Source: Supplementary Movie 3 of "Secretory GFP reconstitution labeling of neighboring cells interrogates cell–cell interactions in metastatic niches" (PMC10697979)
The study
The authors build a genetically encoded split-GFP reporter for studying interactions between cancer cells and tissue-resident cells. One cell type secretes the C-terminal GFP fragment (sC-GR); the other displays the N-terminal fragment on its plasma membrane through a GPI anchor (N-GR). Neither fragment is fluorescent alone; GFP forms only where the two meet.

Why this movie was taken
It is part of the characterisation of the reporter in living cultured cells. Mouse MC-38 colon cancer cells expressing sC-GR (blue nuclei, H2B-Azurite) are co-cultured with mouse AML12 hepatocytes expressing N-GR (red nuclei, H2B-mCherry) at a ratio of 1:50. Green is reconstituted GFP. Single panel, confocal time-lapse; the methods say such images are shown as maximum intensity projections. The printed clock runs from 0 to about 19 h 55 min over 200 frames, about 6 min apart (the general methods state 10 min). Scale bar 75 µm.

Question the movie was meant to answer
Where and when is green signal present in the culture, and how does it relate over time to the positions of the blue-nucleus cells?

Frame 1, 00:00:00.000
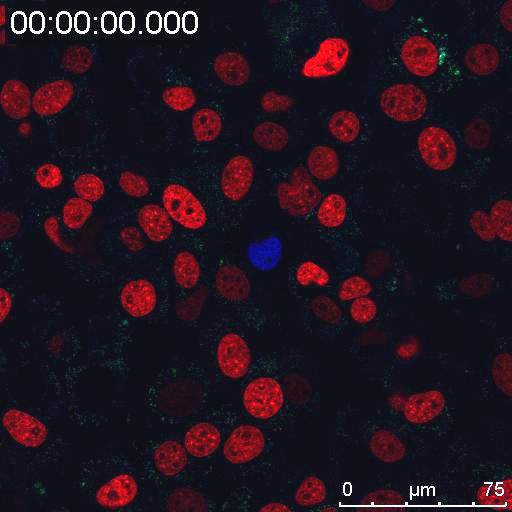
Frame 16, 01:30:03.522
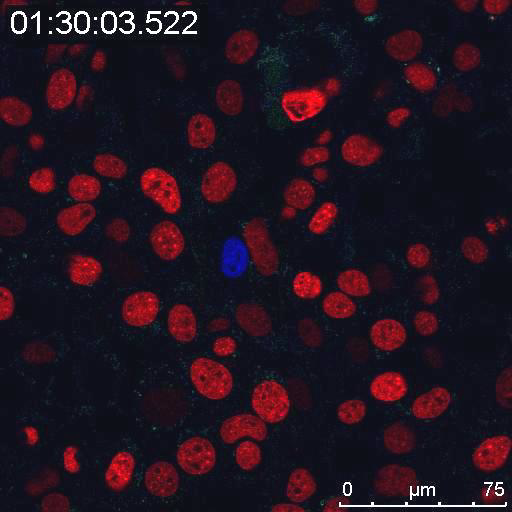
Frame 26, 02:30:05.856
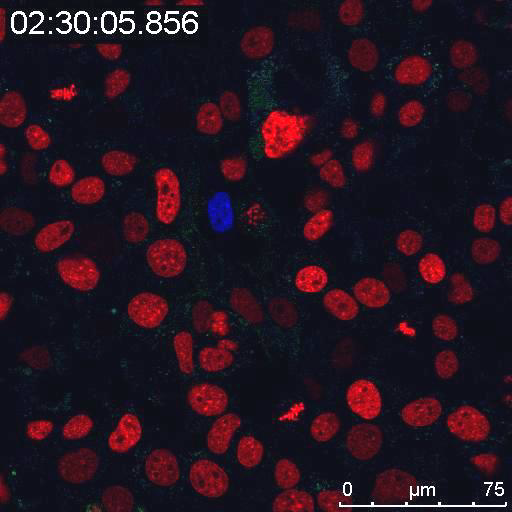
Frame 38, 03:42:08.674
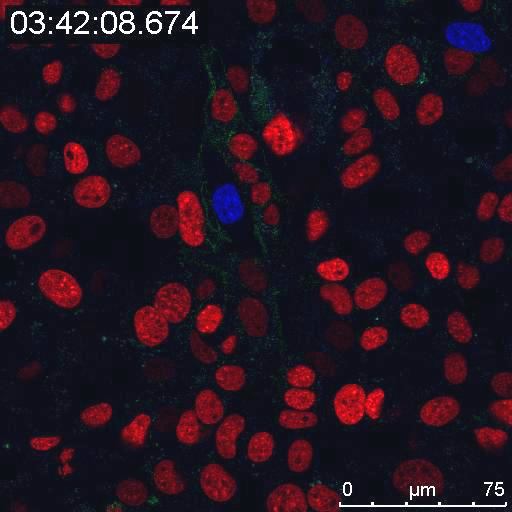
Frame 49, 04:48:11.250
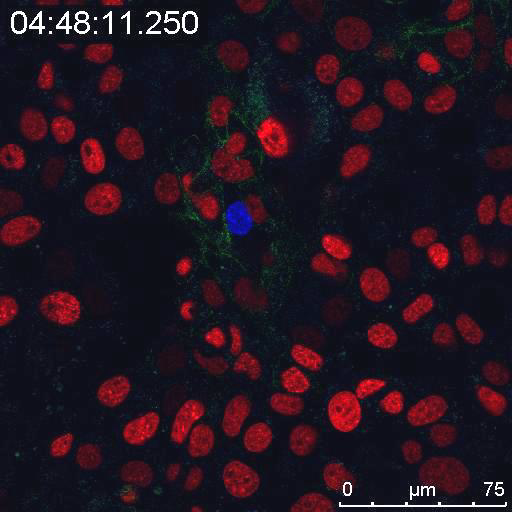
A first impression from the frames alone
The nucleus of a giant round hepatocyte changes from compact to two separated profiles, then to a crescent and a banded rod on the opposite side, without division. Seen: a compact nucleus lies on one side of a granular area until about 6:30 and then dims. Two profiles flank a rounded dark, granular zone at about 8:00 to 11:00. One then fades while the other becomes a crescent, a bean and a grooved rod. No mitotic condensation followed by separation occurs. My notes favour one curved nucleus crossing the imaged depth twice. Further possibilities (inference): a ring or horseshoe nucleus around a large centrosome or granule cluster, slowly rotating; or a nucleus displaced by a large vacuole or an engulfed cell. In known cell-in-cell structures the host nucleus is pushed into a crescent.

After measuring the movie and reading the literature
Giant liver cell's nucleus seems bent, not dividing
In one unusually large mouse liver cell in culture, the nucleus appears to become two separate pieces and then a crescent on the other side of the cell; faint chromatin between the pieces favours one bent nucleus passing through the imaged layer, but two nuclei cannot be ruled out without three-dimensional images.

The first limit: no z stack, membrane stain or DNA measurement is available, so whether this is one nucleus or two cannot be proved. This report concerns one cell and one event.

One very large AML12 cell lies between the two GFP-labelled zones. Its nucleus shrinks in view, a second profile appears beside it, both persist for over four hours, and the second grows into a crescent and then a rod. That sequence is really there. Two details of the first description change: the nucleus starts elongated and briefly dumbbell-shaped, and its fading begins near frame 25, not at 6:30. No condensed chromosomes or cleavage are seen.

The case for a single bent nucleus rests on faint red between the lobes. From frame 104 to 126 it exceeds the cell's own cytoplasm in 21 of 23 frames, and in 13 of 13 from frame 91 to 103, but in only 4 of 9 from frame 82 to 90. Among about 64 pairs of separate bright nuclei with similar gaps, only 1 exceeds 25, whereas the median here rises to 37. The red in the imaged layer falls to about a quarter and later recovers, while neighbouring nuclei stay steady. This suggests the nucleus left the layer and returned; splices and drift do not explain it.

Several results weigh the other way. The link is about a tenth as bright as the lobes. When a third nucleus lies in a gap, 7 of 118 gaps reach similar values. The dying left lobe is separated from the crescent by a dip until about frame 138. A binucleate cell with nuclei meeting out of focus is therefore a serious alternative (about 23%, against about 65% for one bent nucleus). A full ring is never seen face on. An engulfed cell is unlikely, since no inner nucleus or membrane is visible, but there is no marker to exclude it. Turning, polyploidy and any centrosome or Golgi region in the notch are inference.

The two other movies use fibroblasts and show no such case in the frames sampled. The paper shows the cell without comment in Supplementary Fig. 8a. The nearest paper opened, PMC13672370, already describes strongly deformed nuclei in tetraploid cells; PMC10822581 describes toroidal nuclei. What is left as new is a single example in this cell line. Its practical value is a caution: two profiles in a thin optical section need not be two nuclei.

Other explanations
1. Two nuclei in one cell, one leaving the layer as the other enters, perhaps touching out of focus: about 23%. For: the dip between remnant and crescent at frames 126-136, weak early link; binucleate hepatocytes are common (established knowledge). Against: the link from frame 91 on.
2. Two overlapping cells, or a third nucleus below the gap: about 6%. For: the third-nucleus control. Against: one granular outline and no GFP border between the lobes, though this cell is poorly labelled, so that is weak.
3. Nucleus displaced by an engulfed cell or vacuole: about 4%. For: late crescent, less granular centre. Against: no second nucleus, inner membrane or sharp empty space seen; no membrane marker to test it.
4. Slow or failed division: about 1%. Two lobes coexist for over 4 h without condensed chromatin.
5. Drift, focus jump or splice: about 1%.
A closed ring nucleus is a sub-form of the best explanation (about 12% overall): at frames 116-126 there is weak red above and below a darker centre, but no ring is seen face on.

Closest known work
Nearest opened: PMC13672370 (passages). Same: large deformed interphase nuclei in tetraploid cells after mitotic slippage, followed with H2B-mCherry; it also compares polyploid mouse hepatocytes. Differs: ploidy is known there and shape is measured; the passages read show no two-profile to crescent sequence.
PMC10822581 (opened, passages): toroidal nuclei, a doughnut around cytoplasm, detected in 80% of screened cell lines according to its citation of Almacellas 2021 (not opened). Same kind only if this nucleus is a ring, which is not shown.
PMC7247839 (opened, keyword search without a match): uninformative.
Not opened, openings read only: PMC10907354 and PMC7563411 (entosis, crescent host nucleus), PMC5671579 (mononucleate and multinucleate polyploid mouse hepatocytes).
Left as new: only one unstained example in AML12 of such a change in profile over about 20 h; no new mechanism.

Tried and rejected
- Splice, drift, bleaching and field-wide focus change: not found.
- First gap control, not brightness-matched, 95th percentile 47: superseded but kept as a warning, because third nuclei raise it.
- My first claim that the link is present throughout the two-profile stage and runs unbroken into the crescent: narrowed after the same-cell test and the dip at frames 126-136.
- My first claim that the nucleus is always the brightest in the field: narrowed to 3 of 7 frames checked.
- Search for an inner cell boundary in green and blue: none convincing, by eye only.
- Shape screen: long, large blobs 27 of 824 in the main movie, 5 of 470 in Movie 1, 0 of 29 in Movie 2; many may be merged neighbours, so not used as a frequency.

